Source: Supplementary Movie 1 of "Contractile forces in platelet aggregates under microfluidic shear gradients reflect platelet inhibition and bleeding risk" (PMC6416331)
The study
The authors flow human whole blood through a silicone (PDMS) microchannel containing rigid blocks and flexible posts coated with collagen and von Willebrand factor. They use post bending as a force readout and test how platelet inhibitors and patient condition relate to it.

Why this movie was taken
It is part of the basic description of the device, with no inhibitor mentioned. One block (rounded rectangle) and one post (small circle) are seen in phase contrast (grey) overlaid with fluorescence. Red is DiI, a dye absorbed into the PDMS so that the block and post can be tracked; it is not a platelet marker. Wall shear rate for this set of experiments was 8000 per second, at 37 °C; flow is presumably left to right, with the post downstream of the block. The donor and anticoagulant are not stated for this movie. The printed clock runs from 1 s to about 140 s. Scale bar 20 µm.

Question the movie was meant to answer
What do platelets do at the block and post under flow, where and when, and does the post's position change?

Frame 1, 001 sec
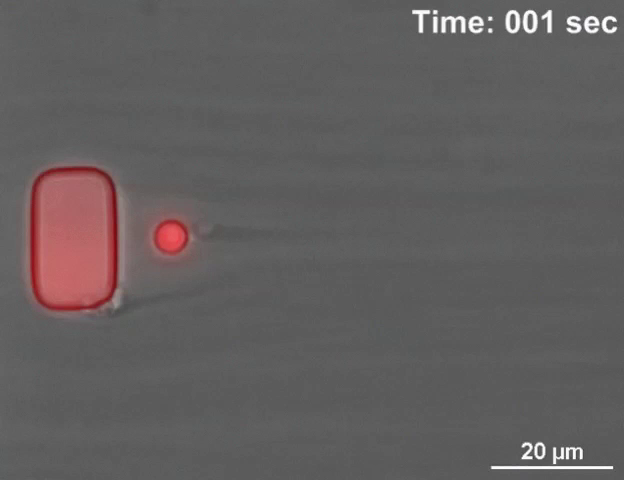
Platelets in this channel meet a model of a damaged, narrowed vessel: flowing blood, a rigid block and a flexible post about 6 µm behind it, both coated with collagen and von Willebrand factor (VWF). In arteries at such high shear, VWF stretches open and its A1 domains catch passing platelets through GPIb, a fast but short-lived bond. Collagen, acting through GPVI, and released ADP and thromboxane then activate them, so integrin αIIbβ3 binds VWF and fibrinogen and links platelets to one another. Actomyosin inside the platelets pulls on those links and tightens the plug. If an aggregate bridges block and post, that pull should bend the post toward the block, while drag would push it downstream, so the direction of movement matters.

At 1 s adhesion has already begun but no bridge is visible. A small clump, probably a few platelets, holds to one downstream corner of the block, and a platelet-sized body sits just behind the post. Each trails a wake pointing away from the block, which supports the presumed flow direction, while the freely flowing cells blur into streaks. The gap looks open, so the post's present position can serve as a near-unloaded reference, apart from drag.

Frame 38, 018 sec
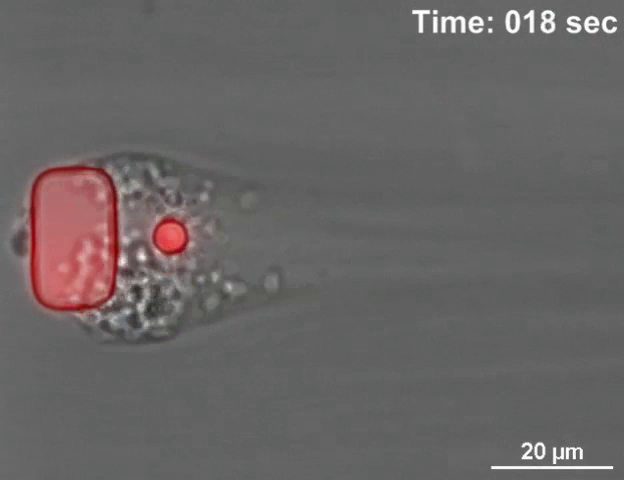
Platelets are now building the bridge by capture, and contraction has yet to show. The first clump grows slowly from its corner, platelets hold behind the opposite corner from about 7 s, and between 12 and 18 s the two masses thicken and spread inward around the post. This acceleration suggests that bound platelets recruit others, probably through VWF, αIIbβ3 and released ADP. The corners are favoured probably because shear peaks there, stretching VWF, then falls in the lee, where caught cells can stay.

Early attachments are weak: strings of platelets trailing behind the post at 9 s and from the first corner at 12 s are largely gone by 15 s. On one flank, attached platelets also creep downstream at roughly half a micrometre per second. Both fit short-lived GPIb bonds that release and re-form. A dark body on the block's upstream face from 6 s is probably a trapped blood cell.

The post has moved less than about 0.1 µm, so the new bridge is probably still too loose or insufficiently activated to pull, though drag could mask a small force.

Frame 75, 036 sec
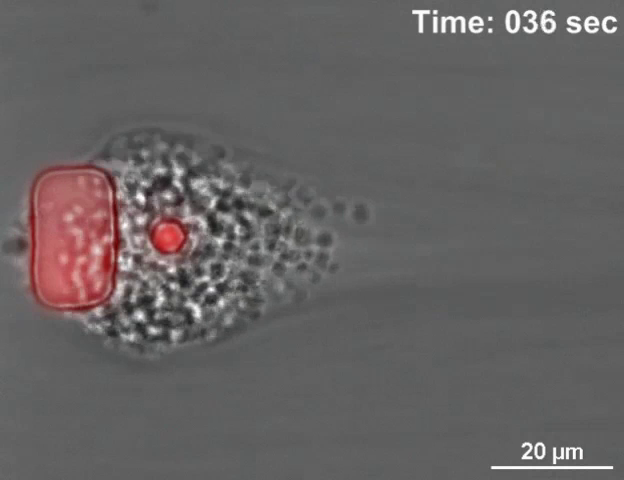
Platelets have begun to contract the plug while they fill the sheltered wake and enclose the post. From about 21 to 27 s they extend each clump downstream as an arm, and they fill the lane between by 33 to 36 s. From about 24 s, the platelets caught in this wake move back toward the post, against the flow. Between 28 and 36 s, one starting 12 µm behind the post travels about 3 µm and one at 21 µm about 4 µm. Neighbours also draw toward the midline, so the network is shortening in two directions, which fits actomyosin pulling through αIIbβ3 links. Platelet deposits on collagen contract in other microfluidic work, though there after flow was stopped (PMC9192180).

Contraction therefore helps draw in the tail tip after about 33 s, alongside shedding of the farthest platelets. Platelets on one flank still creep downstream, probably on GPIb-VWF bonds, and capture widens the plug from about 31 to 38 µm.

The post now lies about 0.3 µm nearer the block, which itself barely shifts. That direction fits the pull, although packing of cells around the post also broadens its outline.

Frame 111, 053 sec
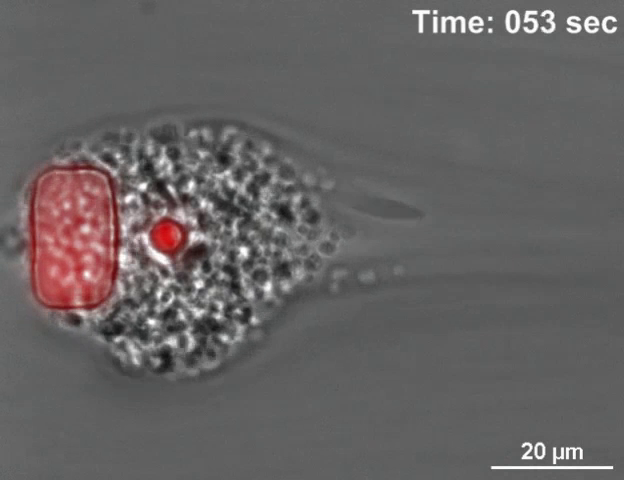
Platelets are contracting the plug from within while capture at its edges hides the shortening. A platelet 9.4 µm behind the post at 36 s lies 6.8 µm behind it by 53 s, and one at 17 µm is drawn in to about 12 µm. Cells farther from the post travel farther, as expected if the whole network shortens, probably through actomyosin pulling on αIIbβ3 links. Tail platelets are reeled in rather than merely shed, so the plug stays short although its rear broadens and fills. It also widens from about 39 to 42 µm, platelets spread upstream beside the block, and more rounded bodies appear over it.

The outermost attachments remain weak: single platelets string out well downstream at 39 to 41 s, but the string is gone by 44 s. The slender body trailing at 53 s is probably a tethered cell drawn out by flow. On one flank, the earlier downstream creep dies out by about 46 s, probably as firmer bonds form.

Beside the post, platelets give way to bright, strand-like material from about 44 s, with a dark cleft just downstream, which local tightening could produce. The post lies about 0.45 µm nearer the block than at 1 s.

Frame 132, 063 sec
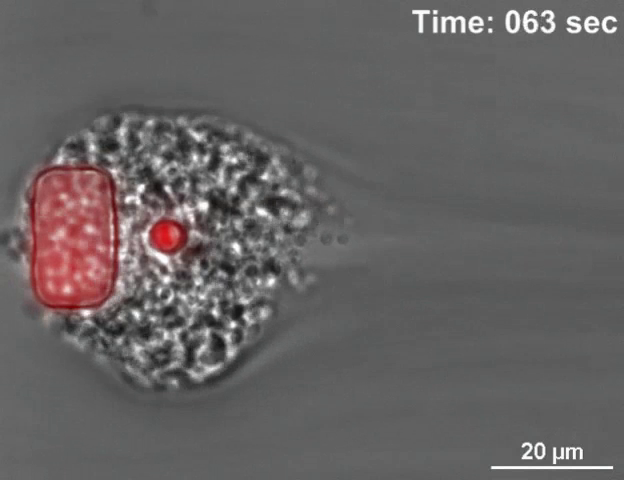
Platelets add to the plug mainly at its flanks while its interior keeps contracting, more slowly, so it grows broader but not longer. The plug widens from about 42 to 45 µm, and on one side platelets build a thicker shoulder upstream beside the block, where collagen, VWF and bound platelets probably offer anchorage. Behind the post, platelets 10 to 18 µm away are drawn about 1.4 µm closer and those farther back about 2 µm. The shortening is about 0.8% per second, down from about 1.2% before 53 s, perhaps because the packed network is stiffening or its pull is nearing balance.

Weak attachments also limit the tail. The slender body is gone by 55 s and the trailing string by 58 s, and platelets at one rear corner are lost between 61 and 63 s. Dark, elongated cells, perhaps red cells, pause along that flank at about 56 and 61 s, then leave.

The bright strands around the post hold their arrangement while outer platelets rearrange, suggesting a firmer core. The dark cleft behind the post shrinks and fades, through infilling or local tightening. The post lies about 0.5 µm nearer the block than at 1 s, in keeping with contraction.

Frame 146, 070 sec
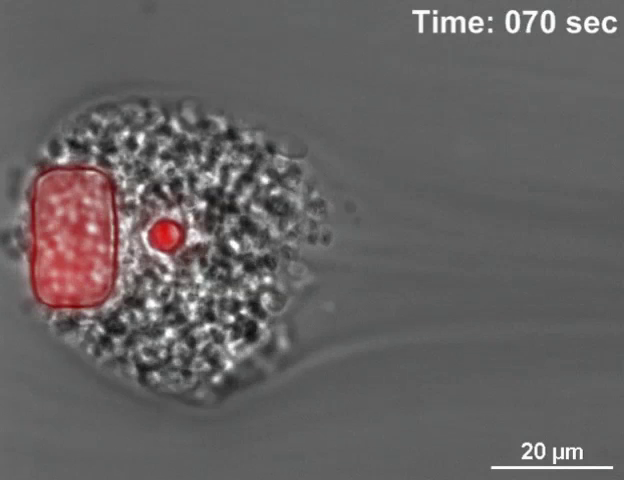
Platelets are still being recruited at the fast-flowing flanks, widening the plug from about 45 to 50 µm, while contraction of the interior slows further. Two tail platelets, keeping their spacing, move steadily toward the post, against the presumed flow, and they belong to a network-wide motion: platelets 10 to 18 µm behind the post are drawn in by about 0.7 µm, those nearer it by only about 0.2 µm. Shedding cannot explain that. Actomyosin tension passed through αIIbβ3 links or VWF tethers probably reels them in, and because cells throughout the interior converge, backflow in the wake is an unlikely cause.

A smooth, elongated body, probably a red cell stretched by flow, clings to one flank from 64 to 69 s and appears shorter and rounder at 70 s; it stays longer than the earlier passing cells. New, loosely packed bodies also gather at the opposite rear corner.

The strands around the post persist, and so does the dark cleft, so its fading did not last. The post moves another 0.1 µm or so and now lies about 0.6 to 0.7 µm nearer the block than at 1 s, a displacement that fits a contractile pull.

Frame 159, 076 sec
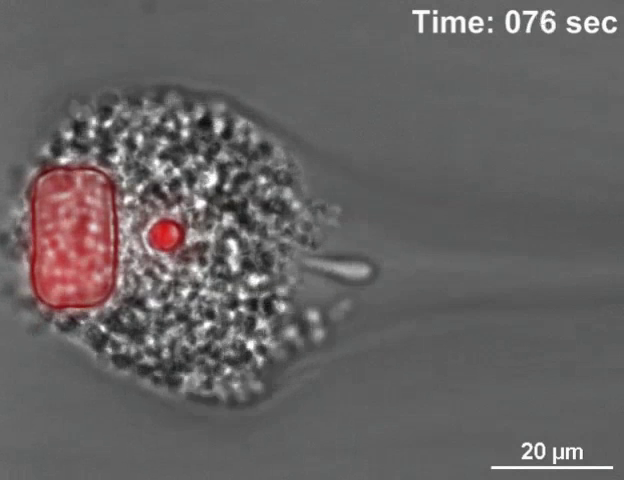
Drag on the plug's rear becomes visible while the interior's contraction fades: a cell, probably a red cell, is caught near the middle of the rear by 73 s and drawn into a teardrop. Its thin neck stays anchored while its rounded end points downstream. It lengthens from about 8 to 12 µm by 76 s, quickly at first and then more slowly, as expected if membrane tension increasingly balances drag. Its orientation confirms forward flow there, so the platelets moving toward the post are travelling against the stream.

Platelets also trail as a beaded string from one rear corner, with a farther one held across an apparent gap, perhaps by a VWF or membrane tether. Others gather at the tip and mask the remaining shortening, in which platelets 10 to 18 µm behind the post come only about 0.4 µm closer. The plug widens only slightly, to about 52 µm, and the flank-bound cell is gone.

Near the post, the strands and cleft persist. The post, about 0.7 µm nearer the block than at 1 s, has almost stopped moving, as expected if contraction is spent or now balanced by the post's stiffness and the plug's own.

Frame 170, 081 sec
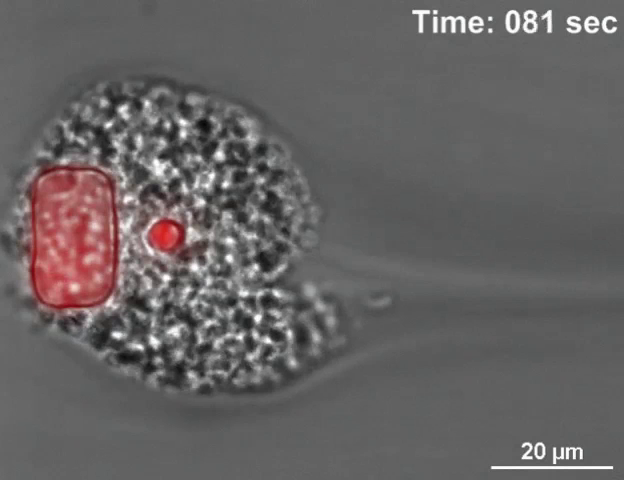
The plug sheds its weakly held rear cells, then rebuilds along one flank. The teardrop-shaped cell shifts about 2 µm farther downstream by 77 s and is gone by 78 s, so drag probably broke its anchor or neck. Platelets at the neighbouring tip string out at 77 s and mostly leave with it, perhaps because they shared tethers.

Near the opposite rear corner, the beaded string becomes a crowded lobe by 81 s. New platelets, and probably some swept rearward along the flank, have filled in around those already caught, showing that fragile tethers can seed firmer growth. One small body lies beyond the lobe, either tethered or departing. This lobe outgrows the rear's middle and leaves a notch, so the notch need not mean contraction.

Inside the plug, platelets toward the rear still creep about 0.3 to 0.8 µm toward the post, so contraction is weak but not finished. Plug width stays near 52 µm, so its earlier widening has stalled. The strands and cleft persist, and the post holds about 0.7 µm nearer the block than at 1 s without clearly moving farther.

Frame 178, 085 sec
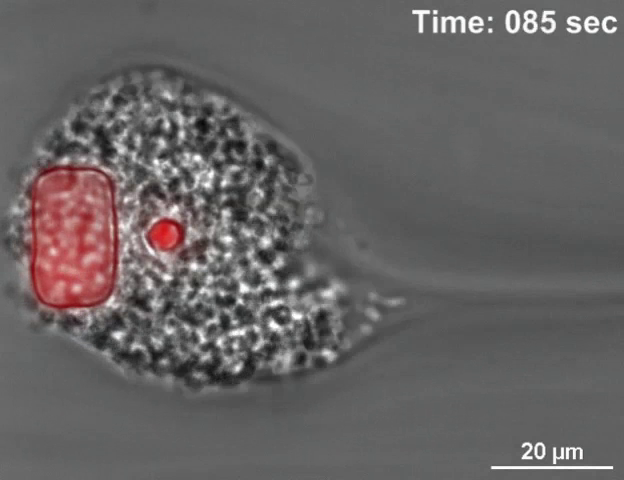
Platelets are now consolidating the rear lobe and filling the notch beside it. New bodies appear along the lobe's inner edge from about 82 s, and by 85 s they form a crowded margin almost level with its tip. The sheltered wake probably slows arriving cells long enough for αIIbβ3 to replace short-lived GPIb-VWF bonds.

The small body beyond the lobe was tethered rather than departing: it lies only about 2 µm farther downstream at 85 s, and other bodies have gathered into a short, branching string with it. Such a tether could be stretched VWF or platelet membrane, which phase contrast cannot distinguish.

Platelets add slightly to one flank while the opposite flank recedes, leaving total width near 52 to 53 µm, so the growth stall continues. A few pale, rounded bodies persist at the other rear edge, perhaps loosely attached platelets out of focus.

The strands and cleft persist around the post, which shifts by less than 0.1 µm and stays displaced toward the block by about 0.7 to 0.8 µm. Peripheral remodelling therefore neither adds to the earlier pull nor releases it.

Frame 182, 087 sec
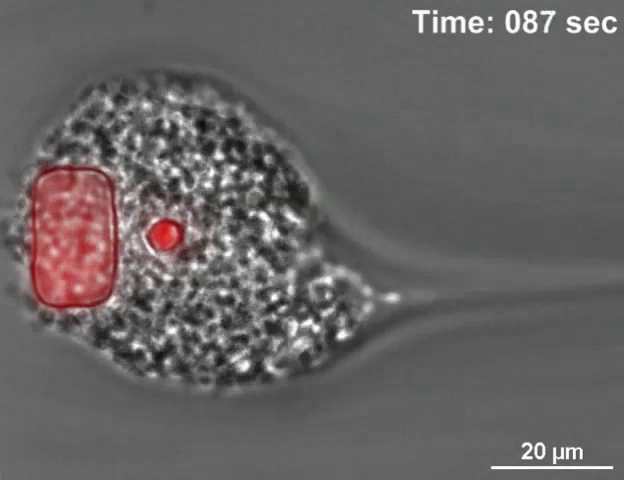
Platelets are now extending the rear lobe along its tether, turning the plug's notched rear into a lopsided taper. The lobe's tip advances about 4 to 5 µm by 87 s, while the far end of the string stays in nearly the same place. The branching string narrows to one bright bead just beyond the tip. Arriving platelets have therefore probably filled in around the tethered ones, strengthening the idea that tethers seed growth, although drag may also have stretched the lobe. Its bodies are loosely packed with visible gaps, suggesting links that are still immature.

At the other rear corner, the pale bodies thin out by 86 s and are gone by 87 s, lost or absorbed. A dark body builds up beside them, perhaps a red cell or overlapping platelets. Much of the notch between the corners fills, so the sheltered wake still favours capture.

Plug width stays near 53 µm. The strands and cleft persist, and the post keeps its displaced position beside the block. Platelets around it now scarcely move, so rear growth is being added to a core whose contraction has nearly stopped.

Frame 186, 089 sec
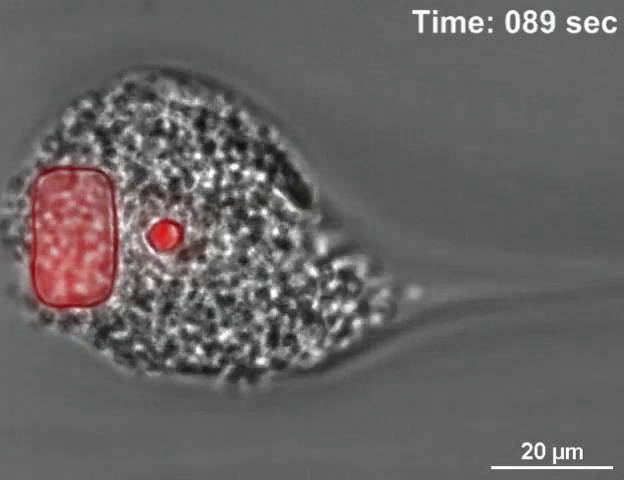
Platelets are packing the rear lobe's open framework, then the lobe lengthens as more cells fill in around its tether. Bodies occupy many of the gaps by 88 s, while the tip stays nearly still. By 89 s the lobe is crowded with small rounded platelets and its tip lies about 3 to 4 µm farther downstream. The bead beyond it also lies about as much farther along, so drag is probably stretching the loosely linked lobe as well as bringing new cells, unless one bead replaced another. Platelets also broaden the lobe toward the opposite corner, shrinking the notch.

At that corner the dark body now has one smooth, elongated outline, roughly 10 µm long, which favours a red cell pressed along the flank over overlapping platelets. The other flank has flattened slightly, with a few bodies protruding from it, so growth remains mostly rearward.

The strands and cleft persist and the post has not moved, so this soft, young tail is not passing detectable extra drag to it.

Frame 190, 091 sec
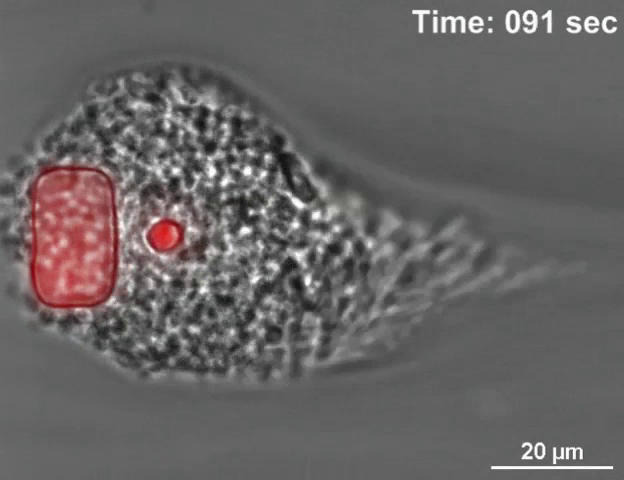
The plug's rear is giving way: drag has overcome the weak links in the young lobe while the aggregate around the post holds. The lobe first stretches, its tip moving about 3 µm downstream by 90 s and the tethered bead about 5 µm. Within the next second, its rounded platelets become a streaked fan reaching roughly 28 µm beyond the bead's 89 s position. The streaks could be stretched membranes and VWF tethers or platelets blurred by rapid motion, so complete detachment is not yet shown.

Dark gaps open roughly 20 µm behind the post, probably where platelet-platelet links are failing. Growth lengthened the lobe into faster flow, probably adding drag before αIIbβ3 bonds and contraction could strengthen it. My suggestion that tethers seed firmer growth was too optimistic for this lobe.

The flank-bound cell remains, though it looks thinner. The post-side strands and cleft persist, and the post has not moved, so little of this load reaches it detectably.

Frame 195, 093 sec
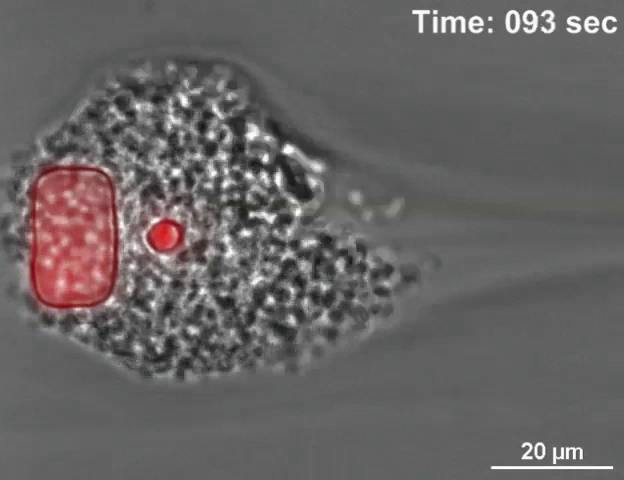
The young rear lobe breaks: drag carries away its outer platelets, while those nearer the post hold. By 92 s the streaked fan runs out of view, and by 93 s it is gone, leaving a blunt lobe of rounded platelets ending about 41 µm behind the post. The complete detachment that was uncertain at 91 s is now well supported, though recoil of some stretched tethers could add to the shortening.

The dark gaps nearer the post have closed, so they were not the final break line, as I had implied. Platelets there probably kept enough αIIbβ3 links to settle back once the load was released, although inward rearrangement or contraction could also help.

Beside the flank-bound cell, pale bodies string out at 92 s and mostly leave, reopening the notch. That cell stays, with bright-edged neighbours now around it.

Plug width remains near 52 µm, and the post is unmoved through both loading and release, suggesting that the tail was mechanically poorly coupled to it.

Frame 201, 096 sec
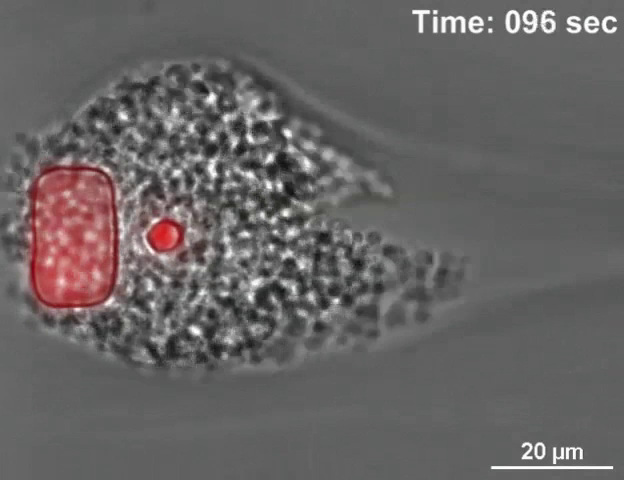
Platelets quickly rebuild what drag removed, and the plug now tapers rearward as two arms. From the blunt lobe left at 93 s, single platelets extend as a short string by 94 s. The string pauses, then broadens by 96 s into a loosely packed tip about 7 µm farther downstream. The surviving platelets evidently still offer a good capture surface, though drag may also be stretching their weak links.

At the opposite rear corner, the flank-bound cell loses its distinct outline by 95 s, having left or been covered. A pale, sheet-like fringe appears there, perhaps drawn-out membrane or blurred cells, and by 96 s beaded, platelet-sized bodies form a tapered arm about 11 µm long. The notch between the arms stays open.

Plug width slips to about 50 to 51 µm as one flank recedes, more likely through loss or rearward sliding than contraction, since the interior no longer draws inward. The post stays where it was, still displaced toward the block; the cleft looks fainter, but it has faded and returned before.

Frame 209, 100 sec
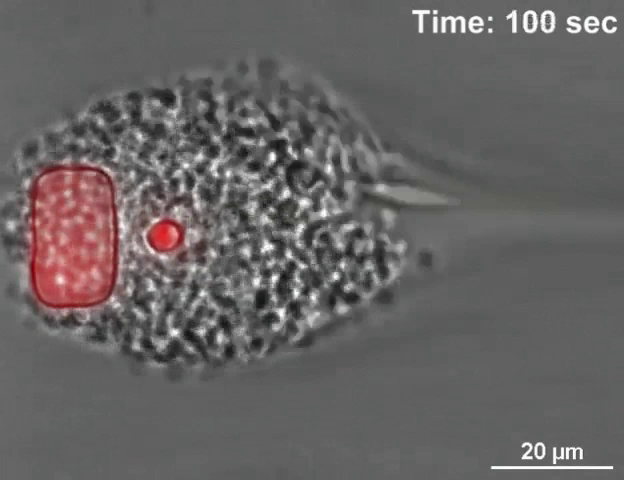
Drag is now reshaping the plug faster than platelets can add to it: one flank appears to slip into the wake while the opposite lobe loses its tip. Until 99 s, changes are modest. The lobe sheds pale, loose bodies by 97 s and regrows a short string. On the other arm, a smooth, spindle-shaped cell replaces or covers the beaded platelets by 97 s; it is probably a red cell, though drawn-out membrane is possible.

Between 99 and 100 s, that arm's flank thins upstream and bulges rearward, with platelets drawn into slanting strands that nearly fill the notch. Outer layers probably slid as weak links broke and re-formed, though rapid capture could contribute. The spindle moves downstream with them but stays attached. The lobe ends about 10 µm shorter than at 96 s, with one body beyond it, more likely through shedding than contraction.

Width stays near 50 to 52 µm, and the post is unmoved, so this yielding still looks peripheral.

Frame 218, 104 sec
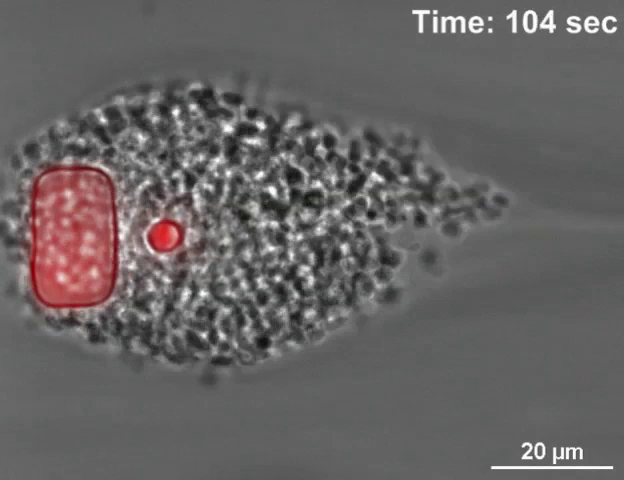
The plug's outer platelets are flowing like a soft material: drag moves them off one flank and into the rear arm. A loose, pale group bulging from that flank at 100 to 101 s reappears progressively farther rearward, reaching the base of the arm by 104 s. This supports the sliding suggested at 100 s, probably with GPIb-VWF and immature αIIbβ3 links breaking and re-forming as cells pass. As the group moves, the plug narrows from about 51 to 46 or 47 µm, mainly on that side, while the interior shows no inward motion, so redistribution explains the narrowing better than contraction.

The arm lengthens slowly until 102 s, then quickly, adding about 10 µm between 103 and 104 s to end roughly 56 µm behind the post. Sliding, stretching and fresh capture probably all contribute. The spindle-shaped cell has left or been covered.

The opposite lobe barely changes, and the body beyond it stays put, so it is probably tethered. Platelets near the post shift by less than about 0.1 µm and those farther back by about half a micrometre downstream, while the post holds its displaced position, so this flow is still mostly confined to the shell.

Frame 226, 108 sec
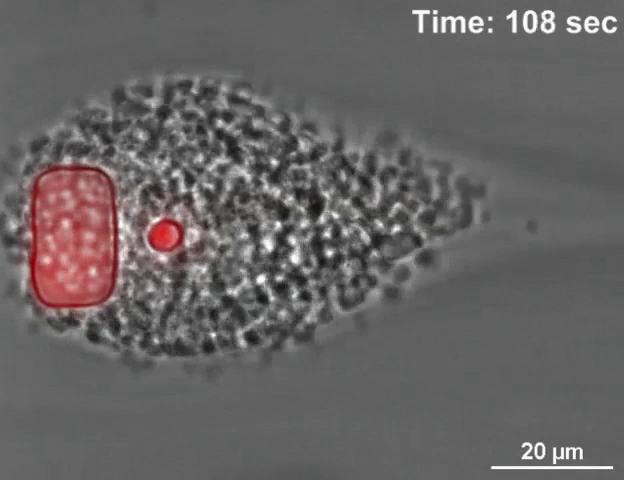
The plug sheds another overextended tip, but its two rear arms now merge into one taper. By 105 s, drag draws the arm's end into a thin string of platelets about 15 µm longer. By 106 s most of that string is gone, leaving a shorter stub and a small trailing string. The stub then thickens, and by 108 s it ends about 53 µm behind the post, with one body beyond it, tethered or leaving. As in the earlier break, weak links probably failed where the tail reached faster flow.

Platelets fill the notch between the arms, and a smooth, curved cell appears there at 106 s. At 108 s a dark, bright-edged body about 7 µm long lies in the same place, probably a red cell trapped between platelets. The body beyond the opposite lobe has still not moved, which supports a tether, and neighbours now gather near it.

The flank that had thinned regains about 1 µm while the other recedes, so width stays near 46 to 47 µm. The post holds its displaced position through this loading and release, so the tail again transmits little force to it.

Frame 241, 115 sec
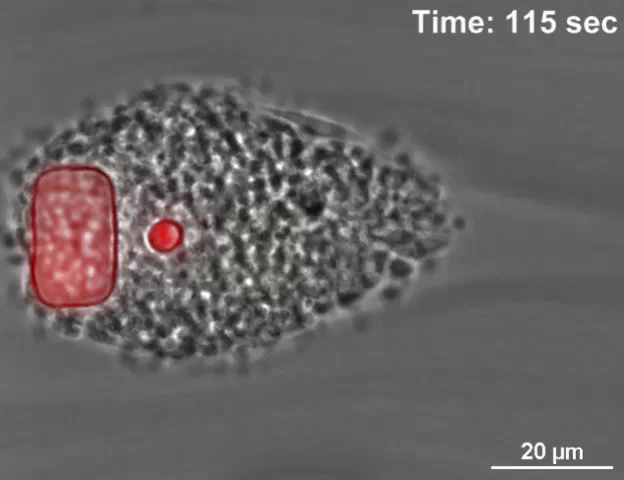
The plug sheds its overextended tip, then holds a blunter rear, where loss, capture and a new round of contraction come close to balance. By 109 s drag has drawn the end into a loose string of platelets. Most of that string is gone by 110 s, and afterward the rear stays roughly 46 to 48 µm behind the post, with single platelets coming and going at the tip.

The platelets of this young tail are now being drawn in. Those about 35 to 45 µm behind the post move several tenths of a micrometre toward it, and a few near the tip about 2 µm, against the flow, probably by the actomyosin pull that shortened the older plug. Platelets 10 to 28 µm back instead drift about half a micrometre downstream, toward the contracting tail. A dark spot at 24 µm, perhaps a trapped cell or a gap, barely moves.

In the filled notch, a bright-edged cell becomes more elongated from 111 s and remains at 115 s, which favours a trapped red cell stretched by flow. Another slender body, about 16 µm long, lies along one flank at 115 s, perhaps a drawn-out red cell or membrane.

Width is about 45 µm. The post keeps its position, about 0.8 µm nearer the block than at 1 s.

